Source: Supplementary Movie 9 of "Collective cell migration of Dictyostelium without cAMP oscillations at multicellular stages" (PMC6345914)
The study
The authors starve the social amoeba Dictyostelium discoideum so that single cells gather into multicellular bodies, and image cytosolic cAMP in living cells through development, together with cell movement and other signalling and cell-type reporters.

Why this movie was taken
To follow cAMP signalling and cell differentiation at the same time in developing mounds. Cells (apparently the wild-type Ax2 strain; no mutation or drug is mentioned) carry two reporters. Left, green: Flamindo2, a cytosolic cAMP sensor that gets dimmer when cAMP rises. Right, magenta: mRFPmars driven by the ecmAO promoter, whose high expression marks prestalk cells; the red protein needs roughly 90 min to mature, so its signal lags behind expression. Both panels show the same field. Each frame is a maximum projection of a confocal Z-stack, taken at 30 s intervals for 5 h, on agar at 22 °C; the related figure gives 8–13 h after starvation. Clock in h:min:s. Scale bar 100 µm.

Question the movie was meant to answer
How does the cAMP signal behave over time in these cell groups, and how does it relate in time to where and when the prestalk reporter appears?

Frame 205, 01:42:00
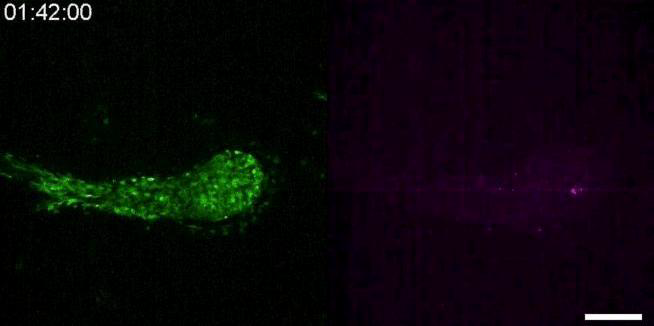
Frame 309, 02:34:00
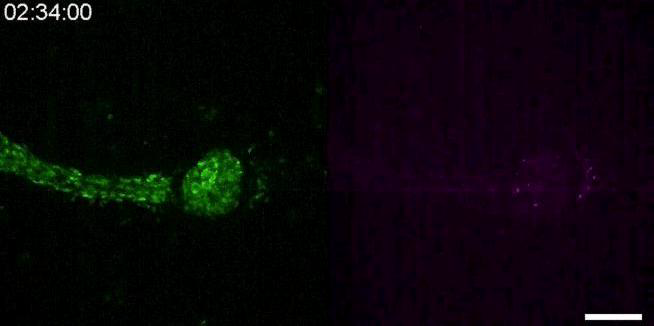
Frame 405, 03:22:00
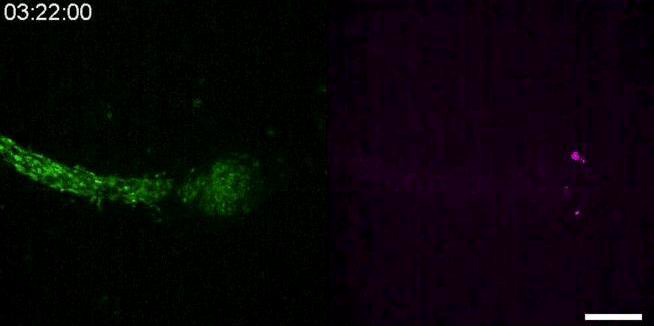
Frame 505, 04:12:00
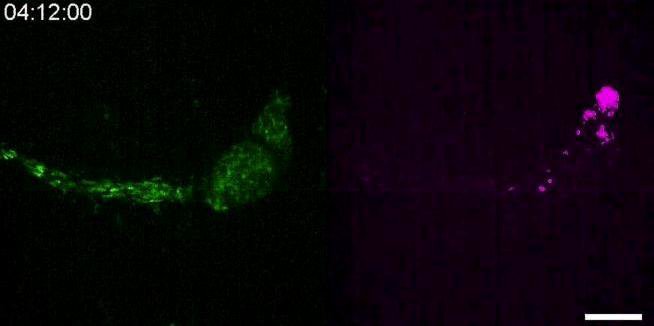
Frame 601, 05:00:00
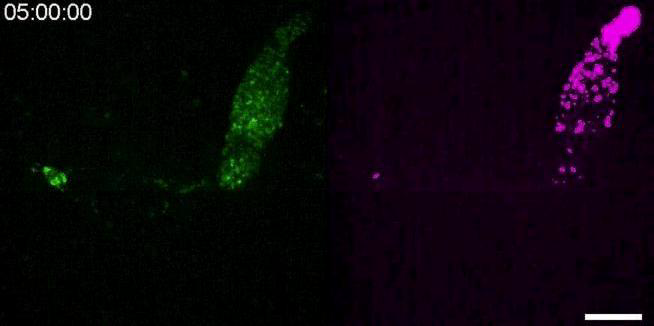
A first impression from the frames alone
Stream cells keep moving inward, apparently faster, after their cAMP waves fade. The earlier notes put stream cells at about 2 µm per min around 03:22, while bands still passed. Labelled cells moved at 4-5 µm per min after 03:35, and the remaining stream flowed to the rear lobe at about 5 µm per min by the end, after the waves had faded (about 03:40-04:00). The frames show the stream emptying toward the body. Wave-guided chemotaxis alone predicts slowing or loss of direction when waves stop. Inference: cells may by then follow contacts with neighbours, or a steady rather than pulsed gradient. The early and late speeds come from different cells, and the early one was measured near an optically confusing gap.

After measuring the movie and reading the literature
Stream cells speed up before their waves fade
In the one slime-mould stream filmed, cells moving into the mound became about one and a half to three times faster, but the speed-up began while cAMP waves were still running along the stream, so it does not show cells moving faster without waves.

What is missing comes first. This is one stream in one movie; no other opened movie follows a stream through wave loss (0 of 3). The tests that would name a guide, adhesion mutants or disturbing cAMP after the waves end, cannot be run here.

As a Dictyostelium mound becomes a slug, a stream goes on feeding its rear. The first reader thought stream cells moved faster once their cAMP waves had died. I measured flow and waves along the same stream.

The speed-up is seen. Flow of unlabelled cells at matched positions rose at least 1.5-fold at 17 of 17 overlapping positions and about 2-fold or more at 12, from about 1.5-2 to about 5-5.7 µm/min. Later cohorts are faster; one parcel followed inward kept nearly the same speed, while two later ones gained speed midway.

The timing claim fails. Waves leave the body by about 03:20, where a 3% wave would have been seen. In the stream, outward bands of about four minutes' period weaken but last to about 04:15-04:30. They were present when the speed-up began at 17 of 17 positions. This meets the reader's own condition for refutation. The paper also says that streams entering a wave-free body still carry waves (Fig. 1e).

After the waves reach the detection limit, motion continues in the leading piece, slower than before at 9 of 11 positions. The detached rear piece slows at 6 of 6 and rounds up. So inward motion may outlast visible waves for about half an hour, with few cells left and a wave of 2-3% easily missed. Contact following is possible there and untested.

The cause of the speed-up is also untested. I first favoured relief of crowding, because the stream narrows as it speeds up. That link disappears when time and position are held fixed (partial 0.09), as does the link with weaker waves (0.07); only time remains (0.67). Time stands for any developmental change. Speed followed individual waves only weakly at one-minute sampling, so I cannot show that waves drive the flow either.

Late speeds are ordinary for wave-bearing streams in this paper (Fig. 3b; Supplementary Fig. 4b). Cells are known to quicken during early aggregation, as waves become more frequent. What remains new is small: in this stream, higher wave amplitude did not go with higher speed.

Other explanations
1. Thinning or relief of crowding behind the mound (about 20%). This was my first preference, and a further test went against it. For: width 92 to 53 µm at x=130-150, raw rho -0.53. Against: the correlation vanishes once time and position are held fixed (partial 0.09), and flux is not constant.

2. Contact following or a steady gradient replaces waves (reader's idea; about 10-15% as cause of the speed-up; not excluded as what sustains late motion). For: the leading piece still moves after 262 min. Against: speed-up precedes wave loss at 17 of 17 positions; speed falls at 9 of 11 leading positions afterwards; the rear piece slows at 6 of 6. Needed tests, adhesion mutants or cAMP perturbation, cannot be run here.

3. Lower wave amplitude itself permits speed (under 10%). Raw rho -0.47, partial 0.07.

4. Measurement artefact (under 5% for the whole effect). Explains the low 03:22 reading by the gap, not a matched rise at 17 of 17 positions. No near-identical successive frames, no growth in saturation.

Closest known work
Nearest: PMC6345914 (source, opened): stream waves feeding a wave-free body, stream speeds, contact following proposed. Left as new: only the hours-long speed curve of one stream set against its own waning waves.
PMC6478855 (passages opened): cAMP waves and cell speed in streams by FRET, speed variably related to cAMP; reports waves persisting into slugs. No late speed rise in the passages read.
PMC10027319 (passages opened): in early aggregation cells get faster and more directional as waves become more frequent and thinner. Same: speed rises over development. Differs: earlier stage, waves strengthening.
PMC7213982 (passages opened): contact following drives bands in a non-chemotactic mutant. Differs: mutant monolayer.

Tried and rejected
Crowding relief as the main cause: raw correlation disappears with time and position held fixed. Constant-flux thinning: flux changes about twofold or more. Speed modulated by wave phase: weak and inconclusive. Single-cell template tracks (1,251): lock to static texture, biased low. First tracker run returned no output. Plane-wave search with free wavenumber picked up moving cells (k about -0.04), so restricted to outward waves. Movies 4 and 8: no suitable stream.

